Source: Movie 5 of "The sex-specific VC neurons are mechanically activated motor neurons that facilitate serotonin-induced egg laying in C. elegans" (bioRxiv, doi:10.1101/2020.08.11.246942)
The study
The authors manipulate and record the cells of the egg-laying circuit (HSN neurons, VC neurons, vulval muscles) in behaving adult hermaphrodites, to learn what the VC neurons do.

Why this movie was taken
Channelrhodopsin-2 is expressed in the vulval muscles (ceh-24 promoter), which the VCs contact, and GCaMP5 and mCherry in the VC neurons. Blue light (470 nm) both drives the channelrhodopsin and excites GCaMP5, so recording and stimulation run together. The background is probably lite-1 without the unc-54 muscle mutation, with all-trans retinal; the caption does not say. Single panel: GCaMP5:mCherry ratio in false colour, blue (low calcium) to red (high). Labels in the first frame mark VC3, VC4, VC5, VC6 and the presynaptic terminus. The animal moves freely, 20X objective. Captured at 20 Hz; stimulation in these experiments was continuous for 3 min, but playback speed and the span shown are not stated. No clock or scale bar is visible in the first or last frame. Text is overlaid on some frames.

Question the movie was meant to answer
What, if anything, happens to calcium in the VC neurons while the vulval muscles are stimulated with light, and in which parts of the cells?

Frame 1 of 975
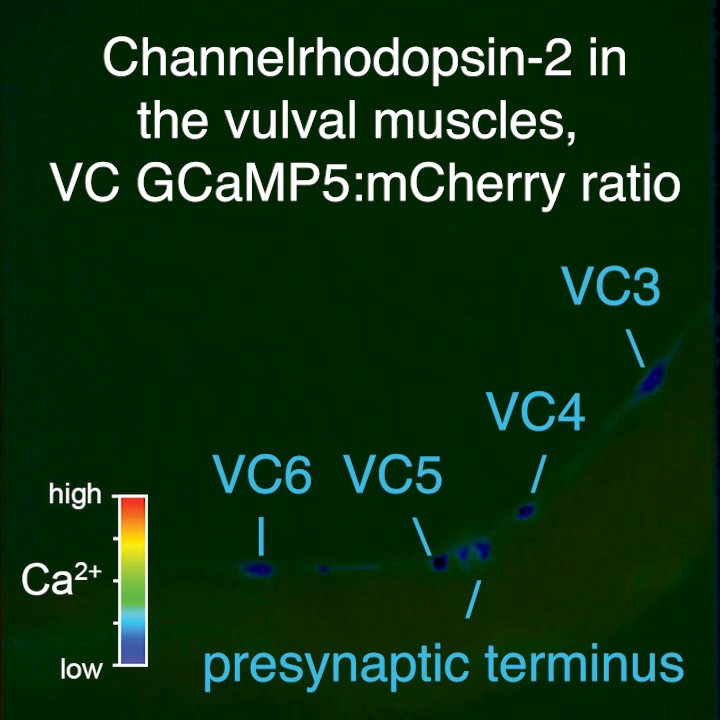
The VC motor neurons lie along the ventral cord of this adult hermaphrodite. VC4 and VC5 flank the vulva, and their processes meet there in a presynaptic terminus on the vulval muscles; VC3 and VC6 sit farther out along the cord. From other work, the HSNs promote egg laying with serotonin and neuropeptides, the VCs release acetylcholine onto the vulval muscles, and VC calcium rises around the strong contractions that open the vulva.

The experiment runs this pathway backwards. Channelrhodopsin depolarises the muscles, the VCs' targets, and GCaMP5 in the VCs reports whether anything returns to the neurons. A response could reflect stretch as the muscles contract, electrical coupling, or a signal relayed through other cells. Comparing the terminus with the somas, and VC4/5 with VC3/6, could help show where such a signal enters.

At this moment the VCs are quiet: all four somas and the terminus beside VC5 have GCaMP5:mCherry ratios at the bottom of the scale, so no part stands out as active. Because the imaging light also drives channelrhodopsin, this may already be the start of stimulation rather than a true unstimulated baseline. The vulval muscles are unlabelled for calcium here, so their contraction must be judged from movement.

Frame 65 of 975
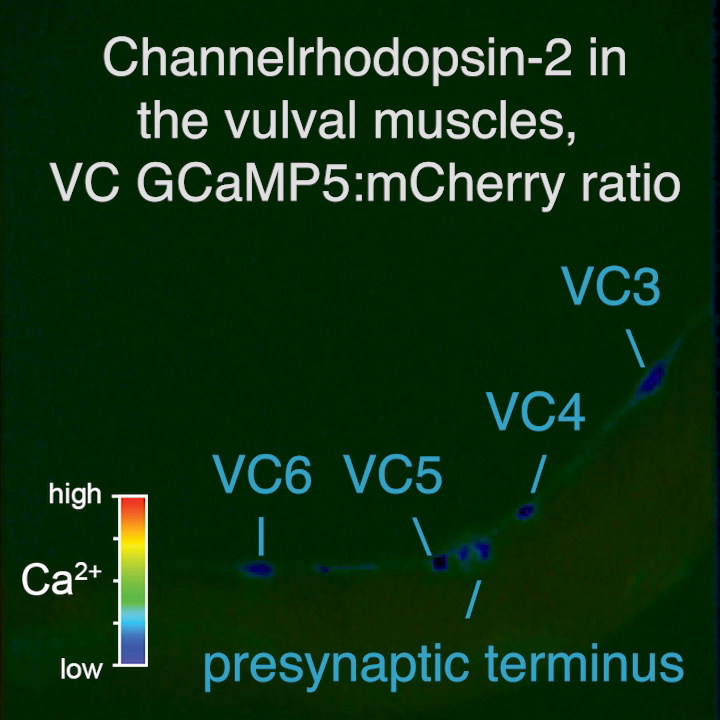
The VCs show no change: VC3 to VC6 and the presynaptic terminus keep the same low GCaMP5:mCherry ratios, and neither the neurons nor the body wall beside them shifts. That stillness is unusual for a freely moving worm, whose ventral cord would normally bend or slide at least slightly. The opening image is therefore probably being held while the labels are read, and they are only now beginning to fade.

If so, this interval says nothing about how long the VCs stay silent under light, nor about a delay between muscle depolarisation and any neuronal response. It remains a single reading of low calcium in the somas and at the terminus, against which later changes can be compared.

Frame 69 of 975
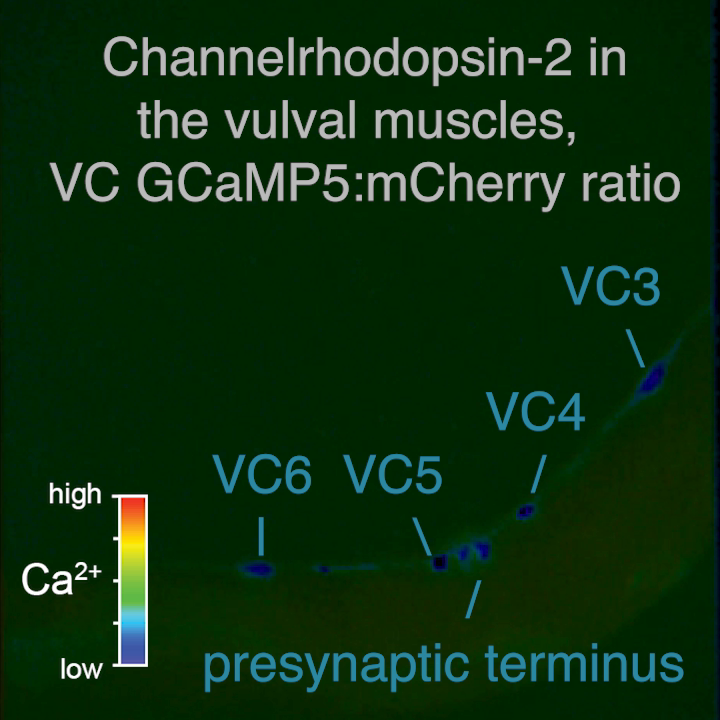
The VC neurons show no change over these few frames: the somas of VC3 to VC6 and the presynaptic terminus at the vulva stay at the bottom of the GCaMP5:mCherry scale, and the ventral cord holds the same curve. Only the labels are fading, which fits the earlier suggestion that the opening image is being held, though so brief an interval could not prove it.

The system therefore offers no new evidence on whether depolarising the vulval muscles reaches the VCs. The low ratios at the terminus and in the somas remain the starting point, and the silence should not be counted as a failure to respond to light.

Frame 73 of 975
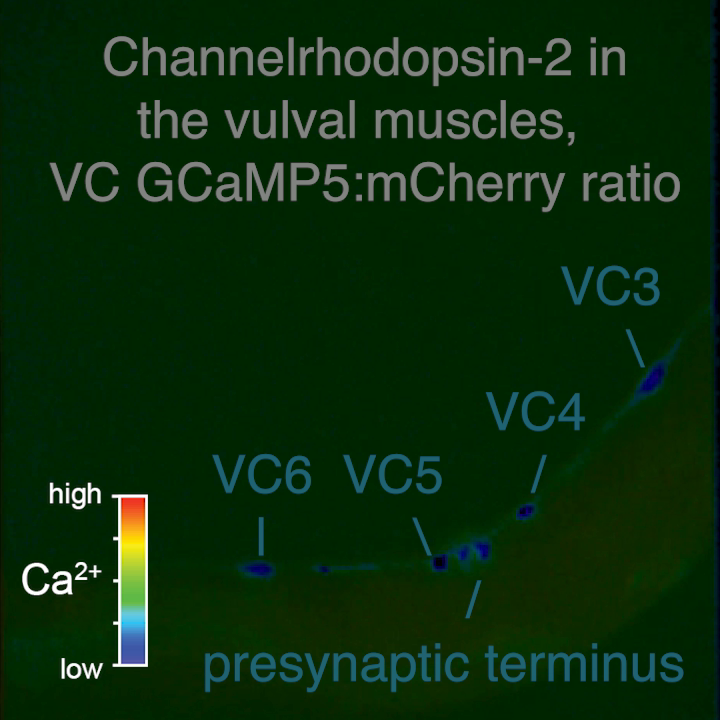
The VC neurons remain unchanged: the somas of VC3 to VC6 and the presynaptic terminus at the vulva hold the same low GCaMP5:mCherry ratios, and the ventral cord keeps exactly its earlier curve while only the labels fade further. The animal is probably still being shown as a held opening image, so this stillness says nothing about its locomotion, about whether the vulval muscles are contracting, or about whether their depolarisation reaches the VCs. The low-calcium state is still one observation rather than a sustained silence under light.

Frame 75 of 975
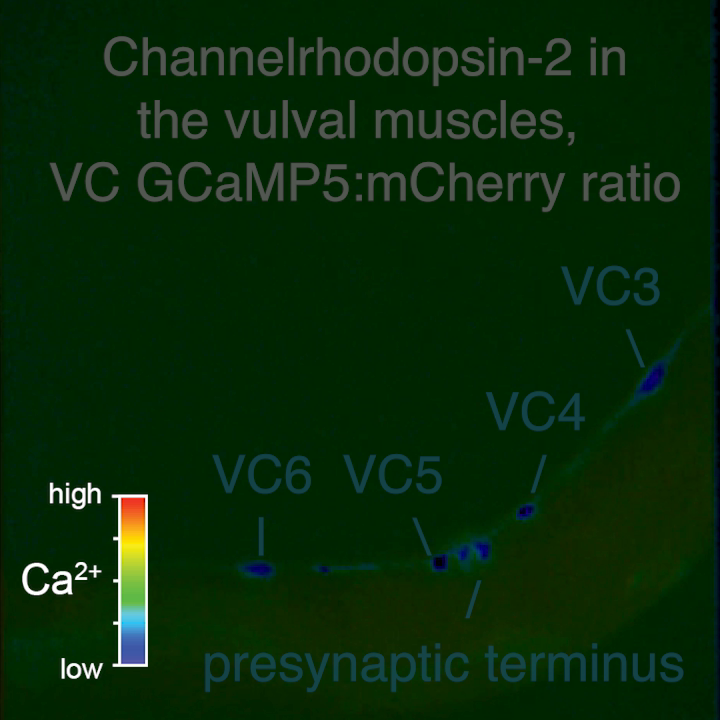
The VC neurons did not visibly change: VC3 to VC6 and the presynaptic terminus at the vulva keep the same low GCaMP5:mCherry ratios and the same positions along an unmoved ventral cord, while only the labels dim further. This is probably still the held opening image, so it adds no time to the low-calcium state and does not test whether depolarising the vulval muscles feeds back onto the VCs.

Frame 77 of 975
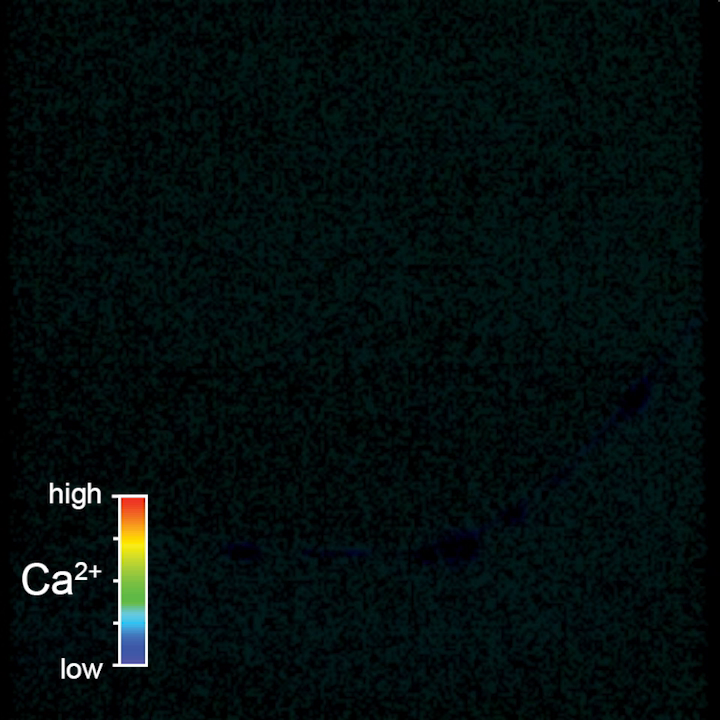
The VC neurons' calcium cannot be read at this moment. The whole field dims abruptly, inside and outside the worm, and the neurons fade with it, so this is a change in illumination or display rather than a fall in VC calcium. The blue light is probably off or only just coming on, which would leave GCaMP5 barely excited and the ratio dominated by noise. If so, channelrhodopsin in the vulval muscles is not yet strongly driven, and this would be close to the true pre-stimulus state.

VC3 to VC6 and the region of the terminus remain faintly visible along a similar ventral curve, only slightly displaced from the held image. The recording itself has therefore probably begun. So small a displacement, in an animal that crawls freely, suggests that the held image was taken close to this moment rather than in a separate episode, so its low ratios probably do describe the VCs near light onset. No muscle contraction can be judged yet.

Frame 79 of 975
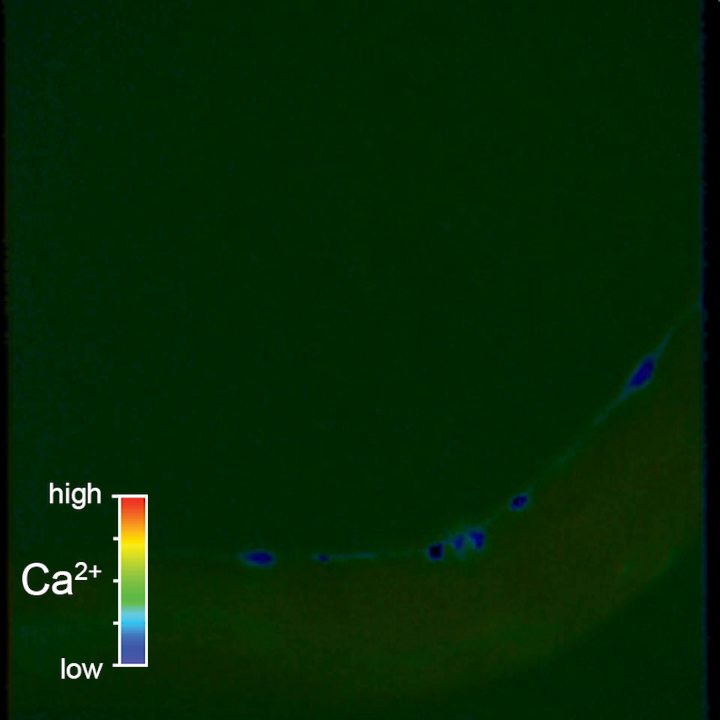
The blue light has probably just come on, so channelrhodopsin can now begin depolarising the vulval muscles while GCaMP5 becomes readable in the VCs. The grainy field has given way to sharply resolved somas and processes, which supports the earlier reading that the dim frame came before full illumination.

At this first readable moment, the VCs are at rest. All four somas, and the short branched endings at the vulva between VC4 and VC5, have GCaMP5:mCherry ratios at the bottom of the scale. Channelrhodopsin opens within milliseconds, but muscle contraction, any signal back to the neurons and the rise of GCaMP5 all take longer, so this is probably close to the true baseline. The higher ratio across the body and background comes from weak light or autofluorescence outside the VCs and does not report their calcium.

The ventral cord has the same shape as in the held opening image, which is this moment shown about 3% larger. The two are therefore one observation of low calcium at light onset, not a quiet period followed by a second reading. No distinct vulval contraction is evident.

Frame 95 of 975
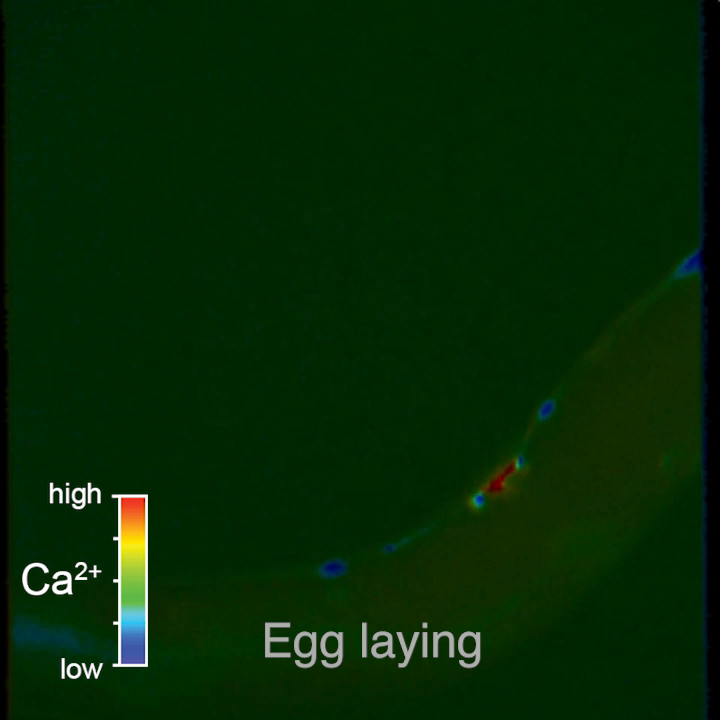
The VC presynaptic terminus at the vulva now fills with calcium as vulval muscle stimulation begins. Its ratio is still low at first, then warms in a small patch within about four to six movie frames of the first lit one, spreads along the endings and reaches the top of the scale. VC3, VC6 and the VC4 soma stay low; the soma beside the terminus, VC5, gains only a slightly higher rim, which may be spillover from the bright endings.

A signal therefore appears to reach the VCs where they contact the muscles. The cord between VC4 and VC5 lengthens by about a fifth, but only after the terminus has started to rise, and VC3–VC4 lengthens while VC5–VC6 shortens, as in an ordinary body bend. Gross stretch of the vulval cord is thus unlikely to start the response. A local tug on the endings, too small to see here, remains possible, as do HSN input and the gap junctions known between VCs and the vm2 muscles (PMC5142809). Calcium entry through local channels would explain the quiet somas.

The authors' overlay begins to mark egg laying, but no egg has emerged yet. With playback speed unknown, the delay cannot be given in seconds.

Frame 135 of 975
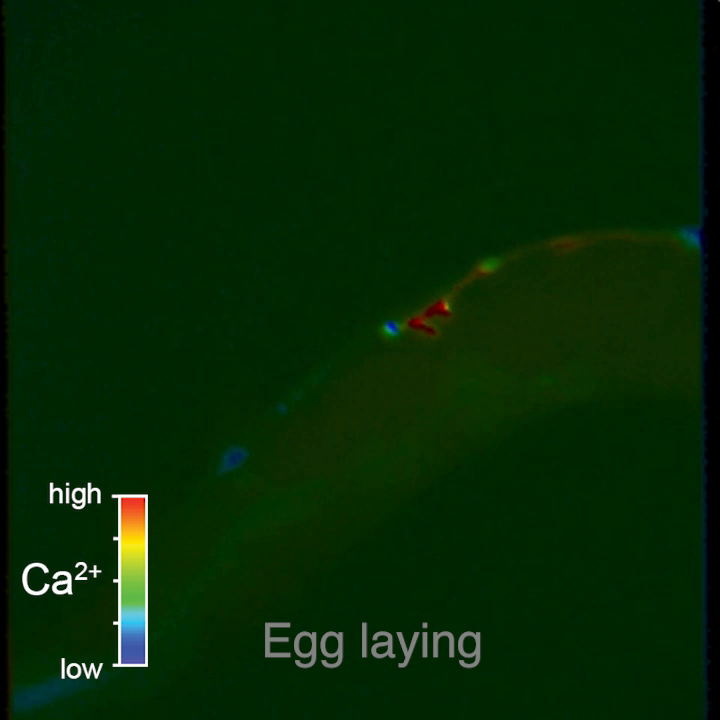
Eggs leave the vulva while VC activity spreads beyond the vulval endings. Probably two emerge in quick succession, near frames 101 and 107, as faint, blurred bodies outside the cuticle beside the terminus that then slide back past VC6. The VC4–VC5 spacing peaks as they emerge and then eases, as expected if the vulva opens. The terminus was at the top of the scale before the first egg appeared, so egg passage did not start its response.

The axon on the far side of the terminus climbs next, with a raised patch beyond VC4 toward VC3, while the VC4 soma rises gradually from low to mid-scale. This soma is too far from the bright endings for spillover to explain its rise. Terminus first and soma later fits a signal entering at the muscle contacts, with depolarisation probably spreading back along the axon. The soma's slower, smaller rise may reflect its larger volume or fewer channels. VC5, beside the terminus, keeps a low core and VC6 stays low; VC3, cut off at the edge, is uncertain.

The endings now spread into a fork, consistent with muscles pulling on them, though body rotation could also expose the branches. Sustained terminal calcium should favour acetylcholine release back onto the muscles.

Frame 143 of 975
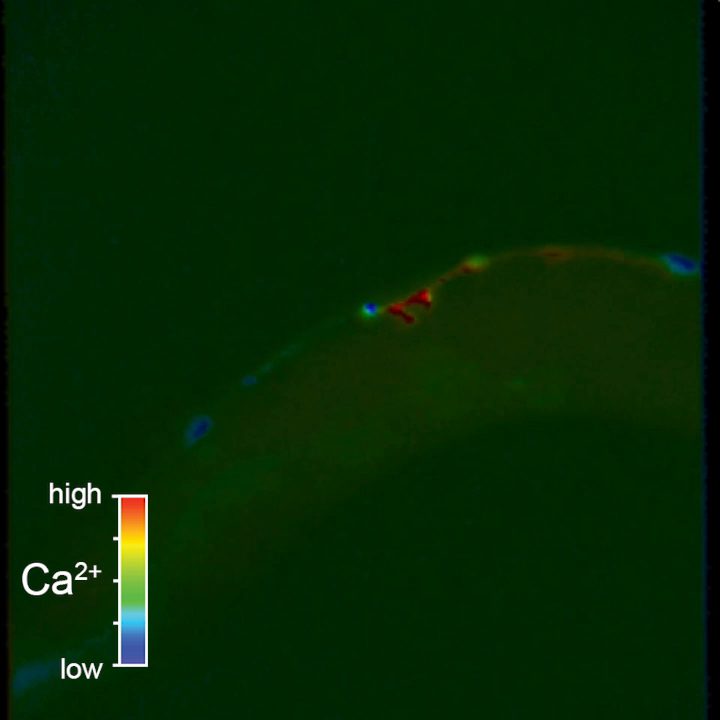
VC calcium activity persists and remains local: the presynaptic terminus stays at the top of the GCaMP5:mCherry scale, while the probable VC4 soma creeps slightly higher, from mid-scale towards a warmer ratio. The axon and its raised patch beyond VC4 stay elevated, so depolarisation, or calcium already inside, is probably outlasting the initial signal at the muscle contacts.

VC3 now slides fully into view and its soma is low, settling the earlier uncertainty, although the raised process runs nearly up to it. That process could belong to VC4, or to VC3 as its fibre toward the vulva; if the latter, the soma is being spared. VC6 and the core of VC5 also stay low, which argues against a general rise across all the VCs.

The endings remain forked and the VC4–VC5 spacing is essentially unchanged while the body bends, so there is no clear sign of the muscles relaxing. Sustained stretch or continued muscle depolarisation could therefore both be maintaining the signal.

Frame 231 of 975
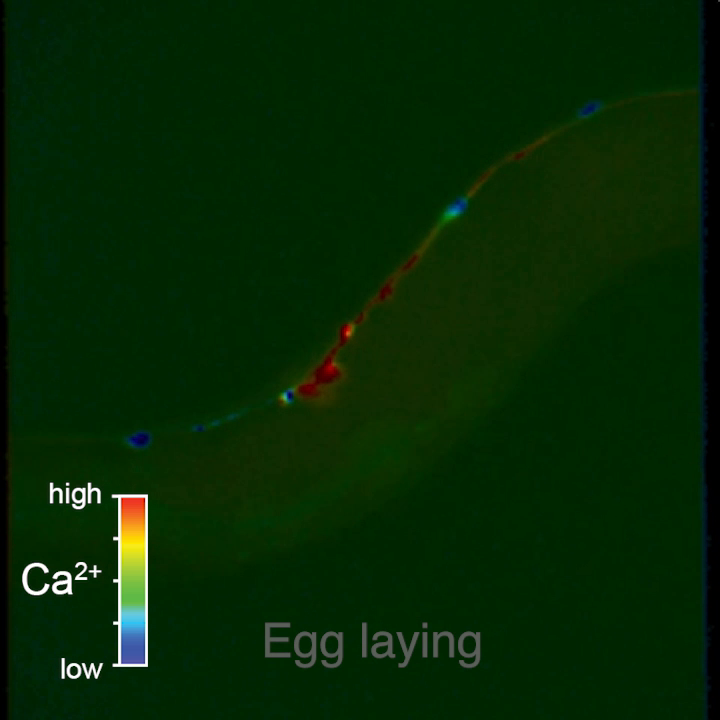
VC activity builds in the cells nearest the vulval muscles: the probable VC4 soma climbs gradually from mid-scale to nearly the top of the ratio, catching up with the terminus, which stays saturated. Depolarisation spreading from the muscle contacts, with slower calcium build-up in the larger soma, would produce this lag.

The raised process now extends past VC3 toward another low soma, probably VC2, so it is unlikely to belong to VC4 alone. The VC3 core stays low despite a warmer edge, while VC5, VC6 and the fibre between them remain low. The response is thus strongly biased to one side of the vulva.

The cord shortens between all the somas as the animal bends ventrally, yet VC4 calcium keeps rising. Lengthening of the cord is therefore not needed to sustain it, though muscle contraction could still deform the endings locally. The fork closes up late, perhaps through vulval movement or rotation, as a second egg-laying label appears; no egg is visible.

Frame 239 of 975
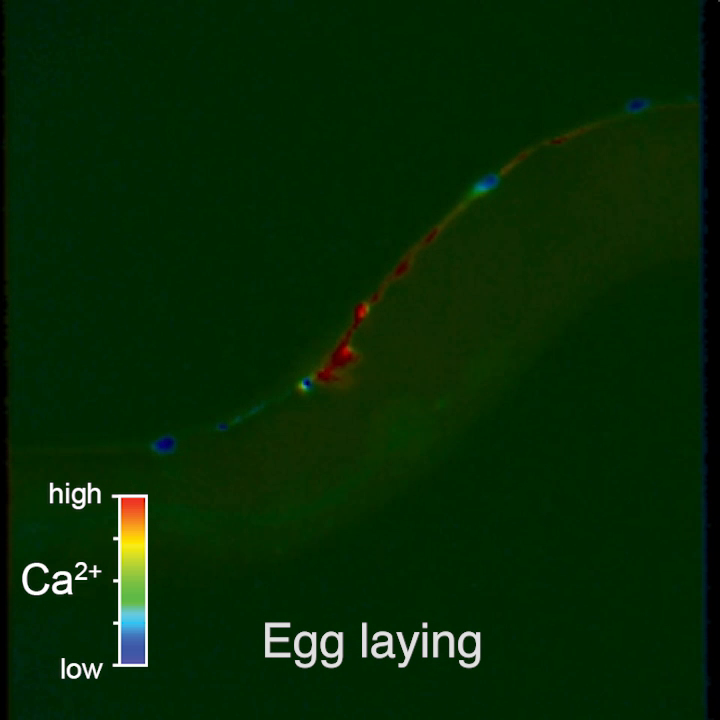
VC activity is being held rather than growing as the second egg-laying label comes up fully. The presynaptic terminus stays at the top of the GCaMP5:mCherry scale, the probable VC4 soma stays near it, and the process running past VC3 stays raised. VC6 and the VC5 core remain low, and VC3 only flickers around a low ratio with its warmer edge.

The terminus was already saturated long before this label, so its high calcium does not mark each egg singly. The muscles are probably keeping the terminals active under continuous light, with egg release needing an additional step such as a stronger coordinated contraction or an egg in position. Any extra pulse at the terminus would be hidden by saturation.

The cord between VC4 and VC3 lengthens again as the body bend moves along, with little change in calcium, which further suggests that body posture is not setting the signal. The endings near VC5 narrow slightly, but no egg or clear vulval opening is visible.

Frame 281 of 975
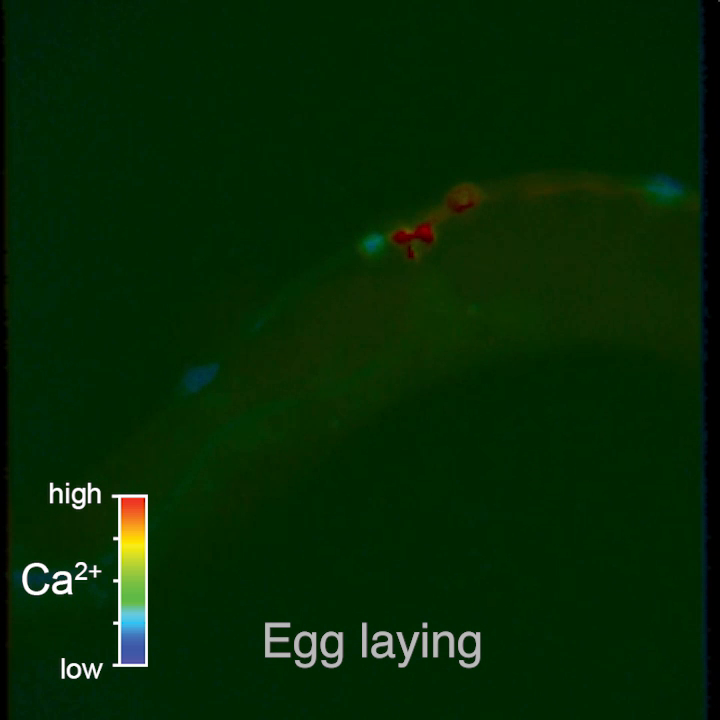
Another egg is laid while VC activity is already high: near frame 255 a faint, blurred body appears outside the cuticle beside the terminus and slides back toward VC6. The VC4–VC5 spacing peaks just as it emerges, which fits vulval opening. It leaves about one body bend after the first eggs, again just after VC5–VC6 was shortest and as the vulva moves to the outer side of the curve. In other work, egg-laying activity also falls when the ventral muscles are relaxed (PMC5142809), so body posture is probably what gates release while the light keeps the muscles driven.

VC calcium does not follow the egg. The presynaptic terminus stays saturated throughout and the VC4 soma stays at the top of the GCaMP5:mCherry scale, though it looks patchier late on.

VC5, VC3 and VC6 drift together from deep low towards slightly higher ratios, VC5 most. They blur and the axon beads smooth out at the same time, so mixing with the surrounding mid-scale signal probably explains much of this; weak VC5 recruitment remains possible. VC5–VC6 lengthens strongly without clearly activating VC6, so general cord stretch is not enough to excite it. The endings reopen into a three-lobed fork, consistent with local muscle pull or rotation.

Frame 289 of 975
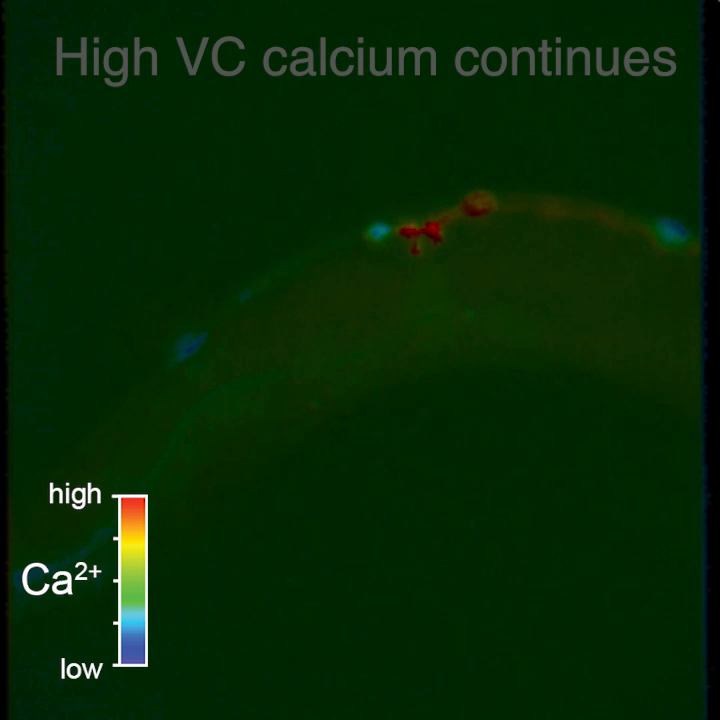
VC activity outlasts the egg-laying event. The egg has slid back along the body almost to VC6, the egg-laying label disappears and the authors' label for continuing high VC calcium fades in, while the terminus stays saturated and the VC4 soma and its axon remain high. The egg's passage did not end the response, so the sustaining input is probably the light-driven vulval muscles, whether by stretch, coupling or a relay. With the light presumably still on, this persistence does not show that the VCs can sustain themselves, and saturation would hide a partial fall at the terminus.

VC5 slips back slightly towards low calcium as its outline and the beaded fibre towards VC6 sharpen, which supports focus mixing over real VC5 recruitment in its earlier drift. VC3 and VC6 stay low. The endings keep their three-lobed fork and the somas hold their spacing while the body slides along its bend, consistent with a maintained rather than a cycling muscle pull, though the muscles themselves are not seen.

